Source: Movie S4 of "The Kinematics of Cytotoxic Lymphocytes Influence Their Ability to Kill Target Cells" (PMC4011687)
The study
The authors add CD8+ cytotoxic T cells to cultures of primary mouse skin keratinocytes presenting an ovalbumin peptide, film them for about 30 h, and measure T cell movement, attachment and target cell death.

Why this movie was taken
It is a control, keratinocytes cultured without T cells. Keratinocytes come from 3–4 day old mouse pups and are usually imaged about 48 h after plating, at 60–70% confluence. Such cultures usually contain a few contaminating fibroblasts. The medium contains the cell-permeable dye SR-FLIVO, which fluoresces red when caspase-3 is activated (apoptosis). The single panel appears to be brightfield merged with fluorescence; in the co-cultures T cells carry green EGFP, but none were added here. Whether these keratinocytes were peptide-loaded is not stated. Probably low-power (×10) widefield time-lapse; 132 frames, printed clock 0:00:00 to 29:28:33 (h:min:s), about 13.5 min per frame. Scale bar 50 µm.

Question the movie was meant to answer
How do keratinocytes behave without T cells over about 30 h, in movement, shape and caspase-3 signal?

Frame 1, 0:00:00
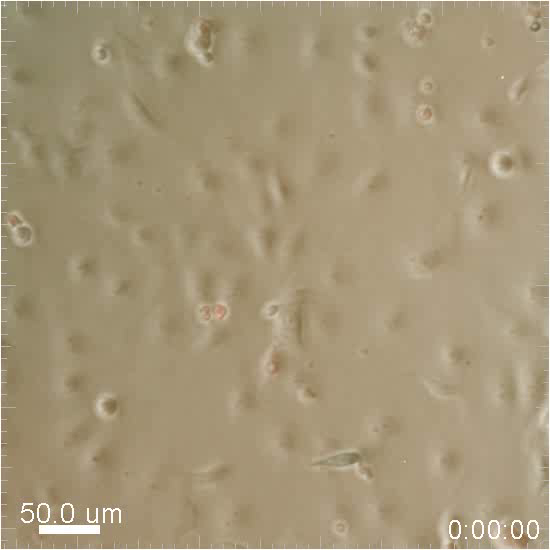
These are primary mouse epidermal keratinocytes, basal-type cells that attach to the dish through integrins, spread into thin sheets, crawl on actin-driven lamellipodia and can divide or differentiate. With no T cells present, the movie measures their own motility, shape change and spontaneous death, the baseline against which T cell killing must be judged. SR-FLIVO enters cells and reports active caspase-3, the protease that dismantles a cell during apoptosis.

At the start most cells are well spread and adherent: they are so thin that their edges barely show, and the soft thicker mounds scattered through the field are probably their nuclear regions. A few cells are rounded and bright-rimmed, which could mean mitosis, poor attachment or early death; one frame cannot separate these. SR-FLIVO already marks a small minority, including a touching pair of compact bodies about 10 µm across and part of a clump near the upper edge. Their small, rounded form fits cells that died before filming, probably from isolation and plating stress, so caspase-3 signal does not start at zero even without T cells. One compact, tapered cell about 40 µm long stands out from the flat cells; it may be a contaminating fibroblast or a retracted keratinocyte, and its movement may help to tell which.

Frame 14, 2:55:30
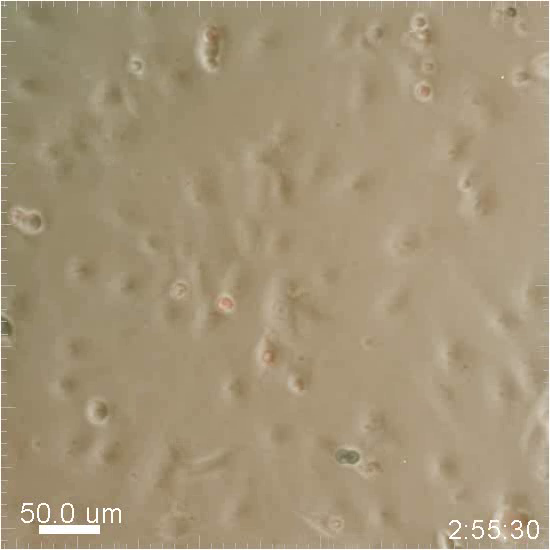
The culture remains mostly alive and motile, and the tapered cell rounds up. It draws in to about 15 µm within 27 min, as cortical actomyosin contraction would produce, looks two-lobed at 1:21, smooths at 1:34 and is two-lobed again to 2:55. Mitosis is possible, but the lobes never part or respread, and together they are no larger than the single round cell, so one contracted, creased cell fits as well. A branched process stands beside it around 0:54, then fades. The rounded cell also carries a weak signal in the channel that shows EGFP in the co-cultures. It is far dimmer than the T cells there and about twice their 7 µm, so autofluorescence is likelier than a stray T cell; its identity stays open.

In the SR-FLIVO-positive pair, one body dims and ends up tens of micrometres from its partner, which stays bright. A dying cell with a failing membrane probably leaks dye, so lost signal need not mean recovery; the drift is probably passive, as living neighbours crawl beneath. A large bright-rimmed round cell slides out of the field on the right by 1:21, so it was loosely attached rather than settled in mitosis. Flat keratinocytes shift and change outline, consistent with lamellipodial crawling. No wave of new caspase-3 activation appears, so baseline death stays low.

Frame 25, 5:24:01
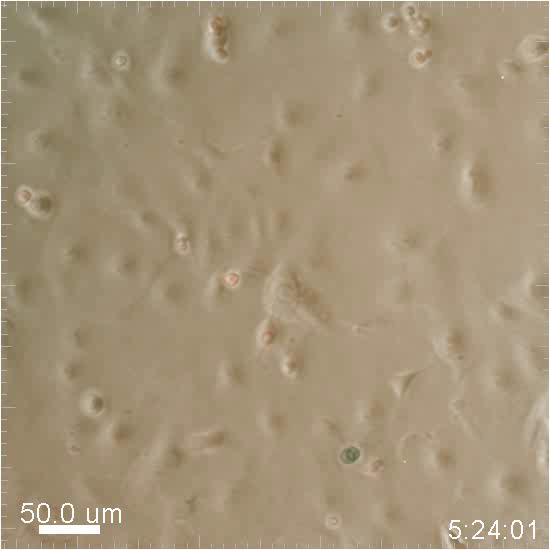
The keratinocyte layer keeps remodelling without a clear new round of death. The dark two-lobed cell neither separates nor respreads, but becomes one round profile about 14 µm across, so the two lobes were probably one contracted cell, although overlapping daughters remain possible. Its weak EGFP-channel signal persists. Branched projections show again beside it from about 3:22 to 4:30, close to where one stood near 0:54, then vanish; they may be its own or a neighbour's.

Flat cells still change position, and their motion probably carries loose bodies along. One small granular body barely moves until 4:30, then travels about 33 µm in 54 min, while the nearby SR-FLIVO-positive body drifts the same way more slowly. Elsewhere, a cell draws into a triangle with pointed ends, suggesting adhesion at its tips under actomyosin tension; it could be a keratinocyte or a fibroblast.

SR-FLIVO stays mostly in bodies already marked. The small positive body in the left-edge pair rounds away from its unlabelled partner, and dead-looking cells in the upper clump regroup.

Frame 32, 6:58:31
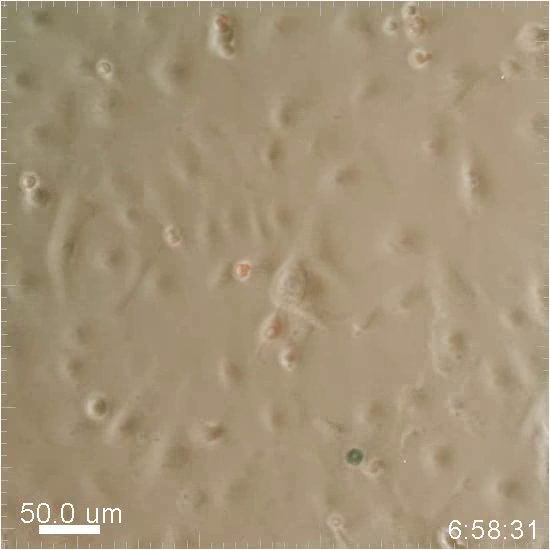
The keratinocytes keep reshaping, and one small body may newly show caspase-3 activity. Toward the left edge, a flat cell gradually gathers into a curved ridge about 85 µm long, bending around a neighbour's nuclear mound. Its gradual emergence over more than an hour suggests actomyosin drawing in a thin sheet while its ends stay anchored; a folded or lifted cell margin would look similar. The triangular cell fades from view between 5:24 and 6:18 and leaves no rounded body. It probably respread, so that retraction looks like part of a live cell's shape cycle rather than early death.

The small granular body, unlabelled at 5:24, shows faint SR-FLIVO from about 6:18, though the signal is close to frame-to-frame variation. It was already compact, so this may be late labelling of a dying cell. It now drifts about 10 µm away from the nearby positive body, suggesting local carriage by different crawling cells. The dark round cell remains compact, giving no further support for division.

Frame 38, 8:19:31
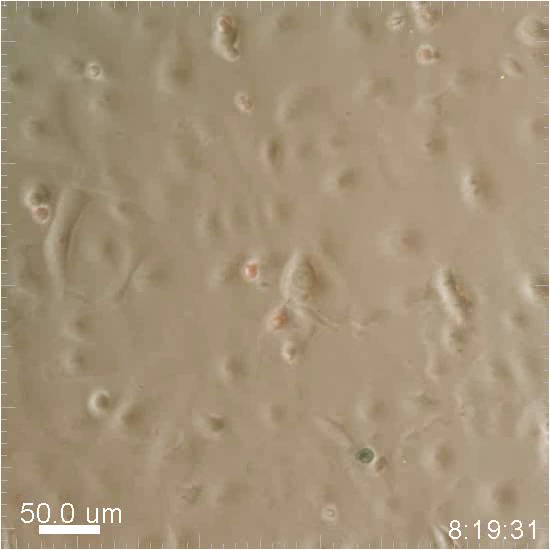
Caspase-3 activity stays confined to a few bodies, while retraction and movement continue around them. The small granular body barely moves at first, then accelerates after 7:39 to about 2 to 3 µm/min, ending about 120 µm away. That is fast for keratinocyte crawling, so passive carriage by flat cells, as suggested earlier, no longer explains it well. It may be loosely attached and drifting in the medium, or a contaminating motile leukocyte, since epidermal isolates can contain Langerhans cells and resident T cells. Its SR-FLIVO signal flickers too much to settle whether it is dying.

At the left-edge pair, the small SR-FLIVO-positive body swings from above its dark partner to below it without losing contact, as if tethered and passively rolled. On the right, a keratinocyte gathers into a thick ridge about 50 µm long between 7:39 and 7:52, and it persists. Rapid actomyosin retraction after adhesions release is likely; without clear SR-FLIVO labelling, it is not evidence of apoptosis. The older curved ridge also persists, favouring sustained tension.

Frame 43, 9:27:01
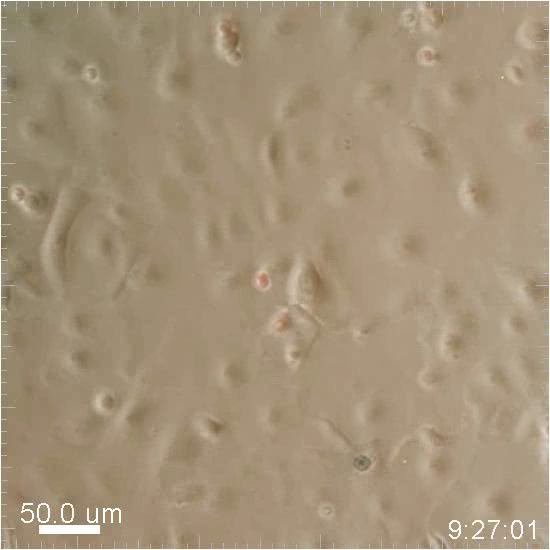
The keratinocytes go through quick, reversible shape changes, still with no clear new apoptosis. The thick ridge on the right vanishes between 8:19 and 8:33, leaving no rounded or SR-FLIVO-bright body. Probably the cell released tension and flattened again, although detachment is not excluded. Near the dark round cell, the reverse happens more slowly: a small mound already present at 8:19 thickens, and from about 9:00 an arched ridge with a trailing process runs from it, as expected of actomyosin contraction against remaining adhesions. The compact, faintly labelled companion that had lain against the dark cell since the start flattens and is no longer distinct at 9:27.

The small granular body keeps travelling at roughly 2 to 3 µm/min, still faintly SR-FLIVO-positive at 8:46, and leaves the field across the upper edge at about 9:00, so its identity and fate stay open. In the left-edge pair, the small body keeps rolling around its partner while losing SR-FLIVO signal, probably through dye leakage or a change in focus. The bright central body stays positive and shifts only about 12 µm, consistent with passive carriage.

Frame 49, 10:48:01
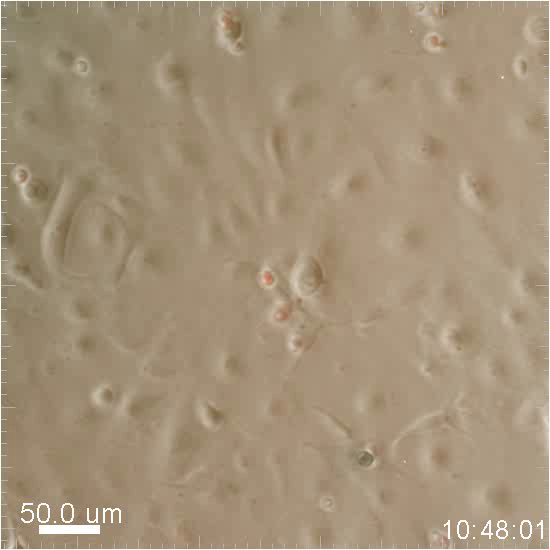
The keratinocytes keep contracting and reshaping, without convincing new caspase-3 activation. In the centre, the thick elongated cell beside the SR-FLIVO-positive bodies gradually draws into a smooth, upright oval about 25 µm across, while thin processes nearby remain. It stays unlabelled, so actomyosin retraction or entry into mitosis are both possible; division or later labelling would separate them from early apoptosis.

Toward the left edge, the long curved ridge holds its shape, and from about 10:21 a thin margin becomes visible below the enclosed nuclear mound, almost completing an oval outline. The ridge is probably a thickened cell border, perhaps one keratinocyte wrapped around another. Near the dark round cell, the arched ridge straightens and lengthens to about 65 µm with a branched far end, suggesting protrusion or tension between adhesions rather than collapse. The dark cell's EGFP-channel signal falls to about a third of its 8:19 level without any gain of SR-FLIVO inside the cell; leakage, bleaching or a focus change could each explain that.

SR-FLIVO returns in the small left-edge body, so its earlier fading was probably focus or orientation, not dye leakage. Several other marked bodies also look brighter now, arguing against a real caspase wave.

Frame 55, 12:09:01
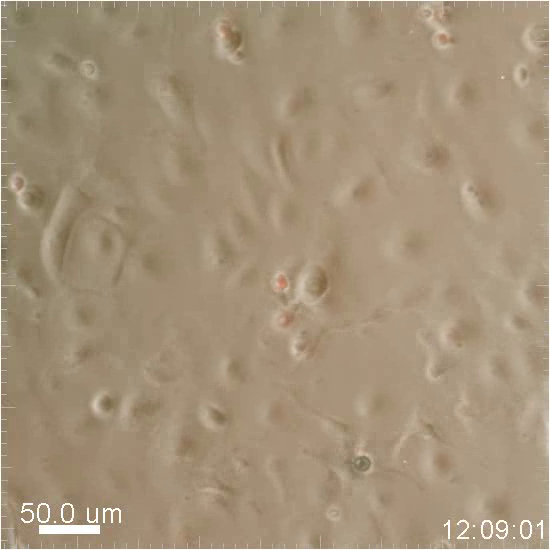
The keratinocytes keep exchanging protrusion for retraction, while the central oval cell stays neither divided nor apoptotic. It remains about 25 µm across, smooth and without SR-FLIVO for more than 80 min; mitotic rounding usually resolves within an hour or so, so division now looks less likely than sustained contraction. The SR-FLIVO-positive bodies beside it shift about 5–11 µm in roughly the same direction as the oval, suggesting that shared contacts or a moving cell beneath them carry the group. From about 11:28, a thin process leaving this group looks straighter and more continuous, as if pulled taut between adhesions.

Near the dark round cell, the arched ridge loses its outer reach, mostly after 11:42, and folds into a short, bent form. Adhesions at its branched end probably let go, allowing actomyosin to pull it back. From about 11:15 a small bright body sits on the dark cell's upper side, perhaps the companion last distinct at 9:13, rolled to a new position. Farther to the right, a cell margin changes outline from frame to frame and ends as a lobed ridge, consistent with ruffling. No new caspase-3 signal rises clearly above the flicker.

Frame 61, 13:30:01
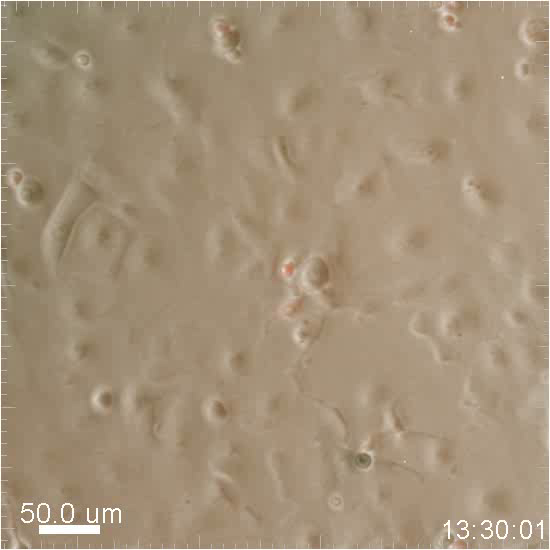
A small patch of caspase-3 signal appears, while the rest of the culture keeps contracting and spreading. The little body on the dark round cell's upper side becomes clearly SR-FLIVO-positive at 12:36, a few micrometres across. The signal lasts through 13:16, outlasting single-frame flicker, then fades by 13:30. Because it caps the cell rather than filling it, it could be a dying fragment or dye-rich debris stuck to the surface, possibly the compact companion that touched this cell earlier, as easily as local apoptosis.

Beside it, the folded cell draws in after 12:36 to a compact body with pointed processes, one long and thin, as actomyosin contraction against remaining adhesions would produce.

The central group moves about 7–15 µm toward the upper edge, the SR-FLIVO bodies farther than the oval, so carriage is only partly shared and the bright body draws closer to the oval. The oval stays round and unlabelled for over two hours, further weakening mitosis. Toward the left edge, the border enclosing the nuclear mound turns angular and its lower margin fades, so the near-complete oval was a changing cell border.

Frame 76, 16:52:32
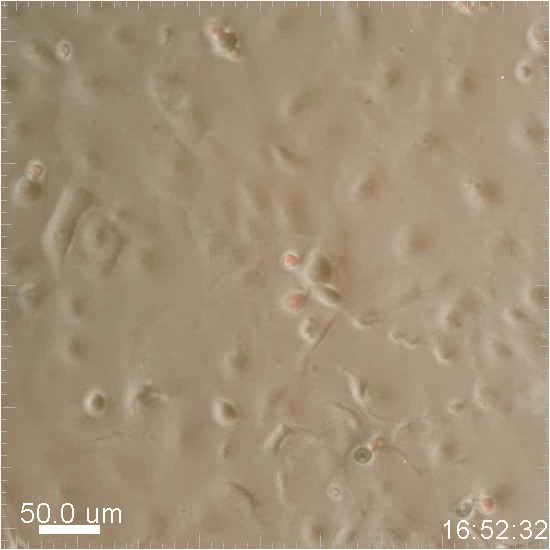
The SR-FLIVO patch on the dark round cell proves to be a lasting attachment. After dimming at 13:30 it returns by 14:24, lengthens above the cell by 15:18, then swings to its side by 16:12, while the round cell stays unlabelled. A dying cell fragment tethered to its surface is likely. The flush over the whole field at 15:04 lasts a single frame and is an exposure change, not caspase activity. The labelled body near the lower edge is not new death: it was at the border beside a dark companion by 13:30–14:10, and the pair moves inward about 35 µm by 16:12.

Nearby, the compact, pointed cell flattens after 13:57. A long ridge then lies parallel to its neighbour until 16:12, and by 16:52 a short, tapered body remains, probably the same cell spreading and retracting.

In the central group, a spindle-shaped body thickens gradually below the unlabelled oval. A thin part was already there at 13:30, so this is probably a neighbour contracting against its taut processes rather than a daughter cell.

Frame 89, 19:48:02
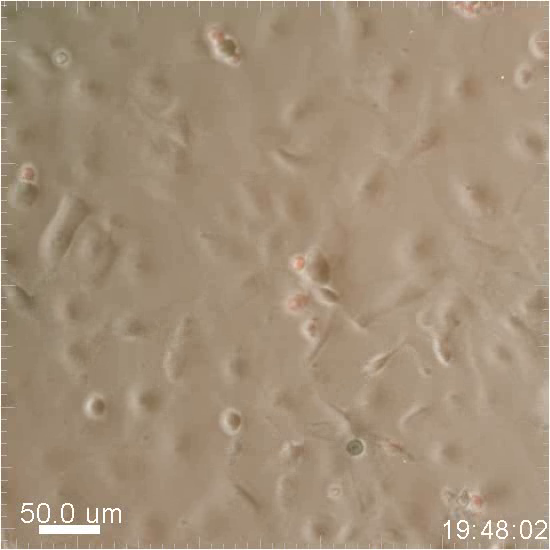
One slender cell goes through a full crawling cycle while caspase-3 activity stays restricted to a few bodies. The tapered cell below the central group fans out at its upper end by 17:19, stretches into a long strap by 18:27, then pulls into a compact head with a tail at 18:54. It re-forms as a spindle by 19:21, pointing a thin process away from its old tail, a net shift of roughly 30 µm. Front protrusion followed by rear release under actomyosin tension fits best; fibroblast or keratinocyte remains open.

The SR-FLIVO patch moves from about 16 to 30 µm from the dark round cell, taking a spindle form along a process already there. This weakens my tethered-fragment view: it may be a slender dying cell, or debris carried by one. Near the lower edge, the labelled body's companion becomes a cluster of granules, suggesting fragmentation, though without clear label of its own. In the centre, the bright SR-FLIVO body, which had been closing on the oval for hours, comes to rest against it from about 17:30. The oval stays unlabelled after nine hours, effectively excluding ordinary mitosis.

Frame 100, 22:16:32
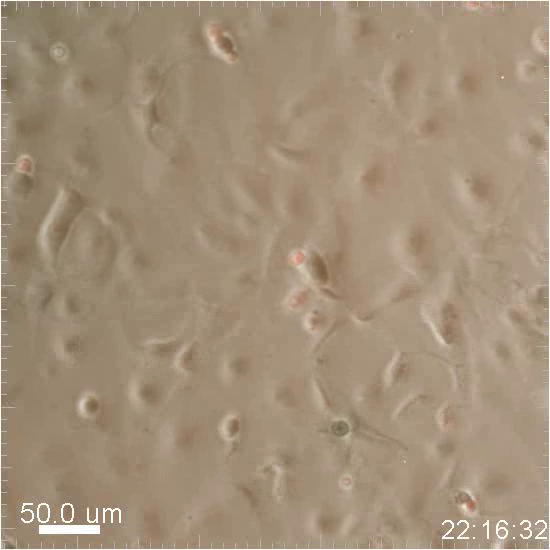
Caspase-3 activity now sits in a body that moves independently of the dark round cell. By 20:15 the SR-FLIVO-marked spindle leaves the process it lay along and rounds into a granular body, travelling roughly 50 µm by 21:22 before nearly stopping. My tethered-fragment view therefore no longer holds; a living cell carrying swallowed apoptotic debris, or a dying cell still moving or being carried, is more likely. The dark cell shifts about 20 µm together with the processes around it. One of these has run down to it from the central group since about 13:30, so they may belong to neighbours that carry it rather than to the dark cell itself.

Below it, a round body about 10 µm across, unlabelled through 21:22, gains clear SR-FLIVO at 21:36 and keeps it to 22:16. It was already compact, so this may be late labelling of a dying cell. Near the lower edge, the granular cluster gathers into one compact body, weakening fragmentation.

The slender cell advances until 20:42, then reverses and turns on a long, thin process, suggesting that its tail adhesion held. The central oval remains unlabelled.

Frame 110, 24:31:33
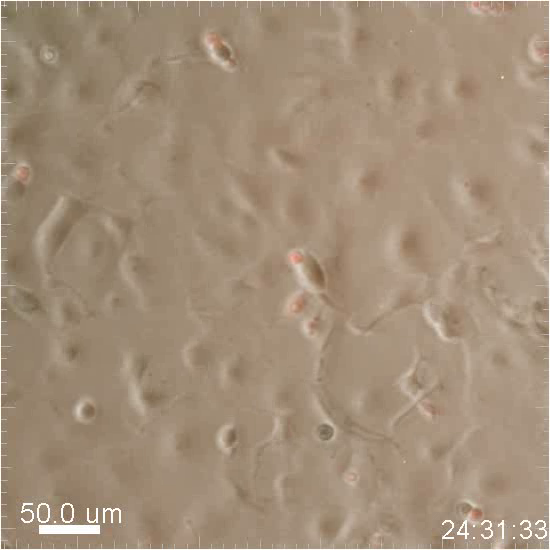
Adherent cells swap arched outlines for straight, taut ones, with no clear new caspase-3 activation. To the right of the dark round cell, a cell with a long arched process, probably the slender cell, shortens that arc between 22:43 and 23:24, then becomes a compact kite with a thin upward process. Below it, a curved ridge straightens into a rod about 50 µm long by 23:24. Loss of some adhesions, then actomyosin tension between those left, would explain both.

The mobile SR-FLIVO body barely travels until about 24:04, then moves roughly 10 µm to the rod and ends tapered against it. Whether it crawls or is carried remains open.

The dark cell shifts about 12 µm, and the process from the central group now runs almost unbroken past it, which supports carriage by that neighbour. The small round body below stays weakly labelled, so its late signal was no flicker, and the central oval remains negative.

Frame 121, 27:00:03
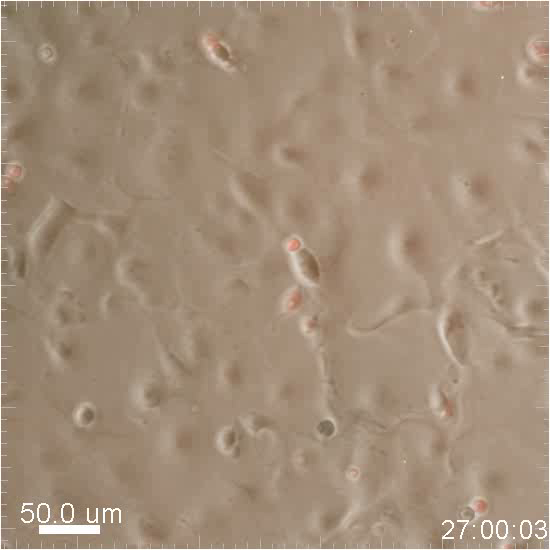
The mobile SR-FLIVO body now moves with an adherent cell, which favours carriage over crawling on its own. The kite-shaped cell and the rod, described as separate, draw together by 25:25 into one branched outline, so they may have been parts of one cell. That cell becomes a triangle trailing a thin process, then a compact body by 27:00. The label stretches along its base by 26:06 and stays on its side, shifting about 15 µm overall. Debris attached to or swallowed by a contracting live cell would fit, but a dying, shrinking cell is not excluded.

Above it, the lobed cell lengthens into a tapered spindle about 50 µm long, probably polarising under tension. The oval and its labelled neighbour shift 5–10 µm toward the upper edge, and their link to the arched process is no longer visible, perhaps released. The oval remains negative.

At the left edge, the shrunken dark companion of the old labelled body gains SR-FLIVO from about 26:33 and still holds it at 27:00. Late caspase-3 activation or dye uptake by a dead cell would both fit; it had been compact and unlabelled throughout.

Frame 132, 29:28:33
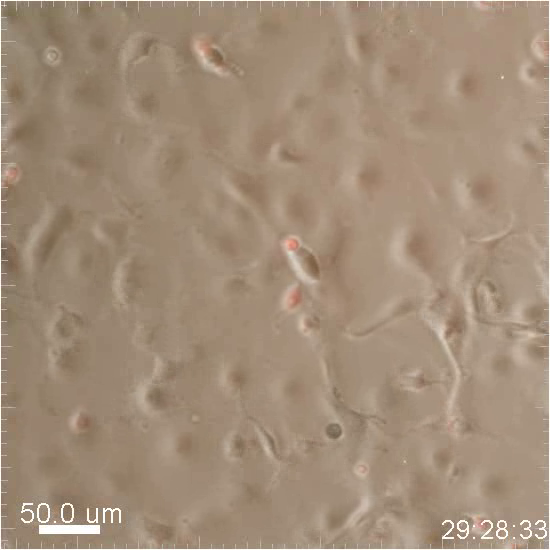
One cell now shows clear new caspase-3 labelling, while its neighbours stay alive and mobile. A compact round cell near the left edge, below the curved ridge, is unlabelled through 27:54, carries SR-FLIVO at 28:07 and keeps it to the end. Its bright rim and dark centre are lost in the same 13.5 min, so the membrane probably failed as the dye was retained; caspase-3 activation, or non-specific binding in a leaky cell, could both follow. It was already rounded, so this is late death of a poorly attached cell.

The compact cell that seemed to carry the mobile SR-FLIVO body moves off by 27:54, trailing a thin process and leaving the label behind. The label was therefore probably attached debris or a separate dying cell, not that cell's own caspase-3. Meanwhile the spindle extends a thick process that reaches it by about 28:34, roughly 80 µm long, consistent with protrusion and new adhesion.

The labelled left-edge companion keeps its signal, weaker at the border. Many spread cells now carry a faint haze of SR-FLIVO signal over their nuclear mounds, several times weaker than in the bright bodies; they keep their shape, so it probably reflects slow dye retention or autofluorescence. The central oval stays at that faint level, and overall spontaneous death remains sparse without T cells.

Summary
Mouse keratinocytes attach through integrins, crawl on actin-driven lamellipodia and change shape as actomyosin pulls against their adhesions. SR-FLIVO reports caspase-3 activity in dying cells. A few compact bodies were already labelled at 0:00, probably casualties of isolation and plating. Most cells stayed spread and moved throughout.

Early on, shape change was often reversible: a triangular cell had faded from view by 6:18, and a thick ridge formed near 7:45 and vanished by 8:33, neither leaving a labelled body. Near the left edge, another ridge formed by about 6:58 and persisted, while a central oval cell rounded by 10:48 and never gained a bright label. After about 16 h, slender cells stretched, retracted and turned, and by 29:28 long, taut processes were more conspicuous. New SR-FLIVO signal was sparse and fell on compact bodies: a patch beside the dark round cell from 12:36, later mobile; a small round body from 21:36; a left-edge body from about 26:33; and a rounded cell at 28:07. All kept some label to the end. An apparent early division did not hold up, and I saw no convincing mitosis.

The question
The movie answers partly. Without T cells, keratinocytes remain mostly adherent, crawl slowly, and repeatedly contract and respread over 29 h, with no wave of caspase-3 activation. Frames 0:00, 12:09 and 29:28 show the persistent spread population. Frames 8:19 and 22:16 show strong contraction without labelling, so shape change alone is a poor sign of killing. Frames 22:16 and 29:28 show late-labelled bodies.

A death rate or speed cannot be given: this is one field, thin cells are hard to follow, fibroblasts are not marked, a faint SR-FLIVO haze builds up over living cells, and cells leave the field. A later study with this assay runs such monocultures to set baseline death and counts labelled bodies over 12 µm as keratinocytes (PMC5814191); many here are about 10 µm, so they may be fragments or other cells. Peptide status is unknown, and comparison with T cells needs the co-culture movies.

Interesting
1. The rounded cell toward the lower left was already round at 0:00 but gained SR-FLIVO only at 28:07, losing its bright rim within the same 13.5 min. Poor adhesion may lead to very delayed apoptosis (anoikis), or the dye may have entered a cell whose membrane had just failed. I am confident of the timing, not the cause. A membrane-impermeable DNA dye and a caspase inhibitor would separate these.

2. The central oval gained no bright label while a SR-FLIVO-positive body came to lie against it (about 25 µm apart between centres at 12:09, touching from about 17:30 to the end). It may be binding, or starting to engulf, a dead neighbour; keratinocytes can do this in other work. Shared passive carriage is equally possible, so confidence is low. Confocal imaging with membrane and lysosome markers would test it.

3. The dark round cell carried a weak EGFP-channel signal early, which faded irregularly to near background, although no EGFP T cells were added. It is larger and far dimmer than the co-culture T cells, so an autofluorescent cell is likelier than a stray T cell. I am sure of the signal, unsure of its source. An anti-GFP and CD8 stain would decide.

4. Long, slender cells and processes became more prominent late, especially on the right. Fibroblast expansion, keratinocyte migration or differentiation could explain this. I am moderately sure of the trend, unsure of identity. Staining for keratin 14, vimentin and keratin 10 after filming would decide.

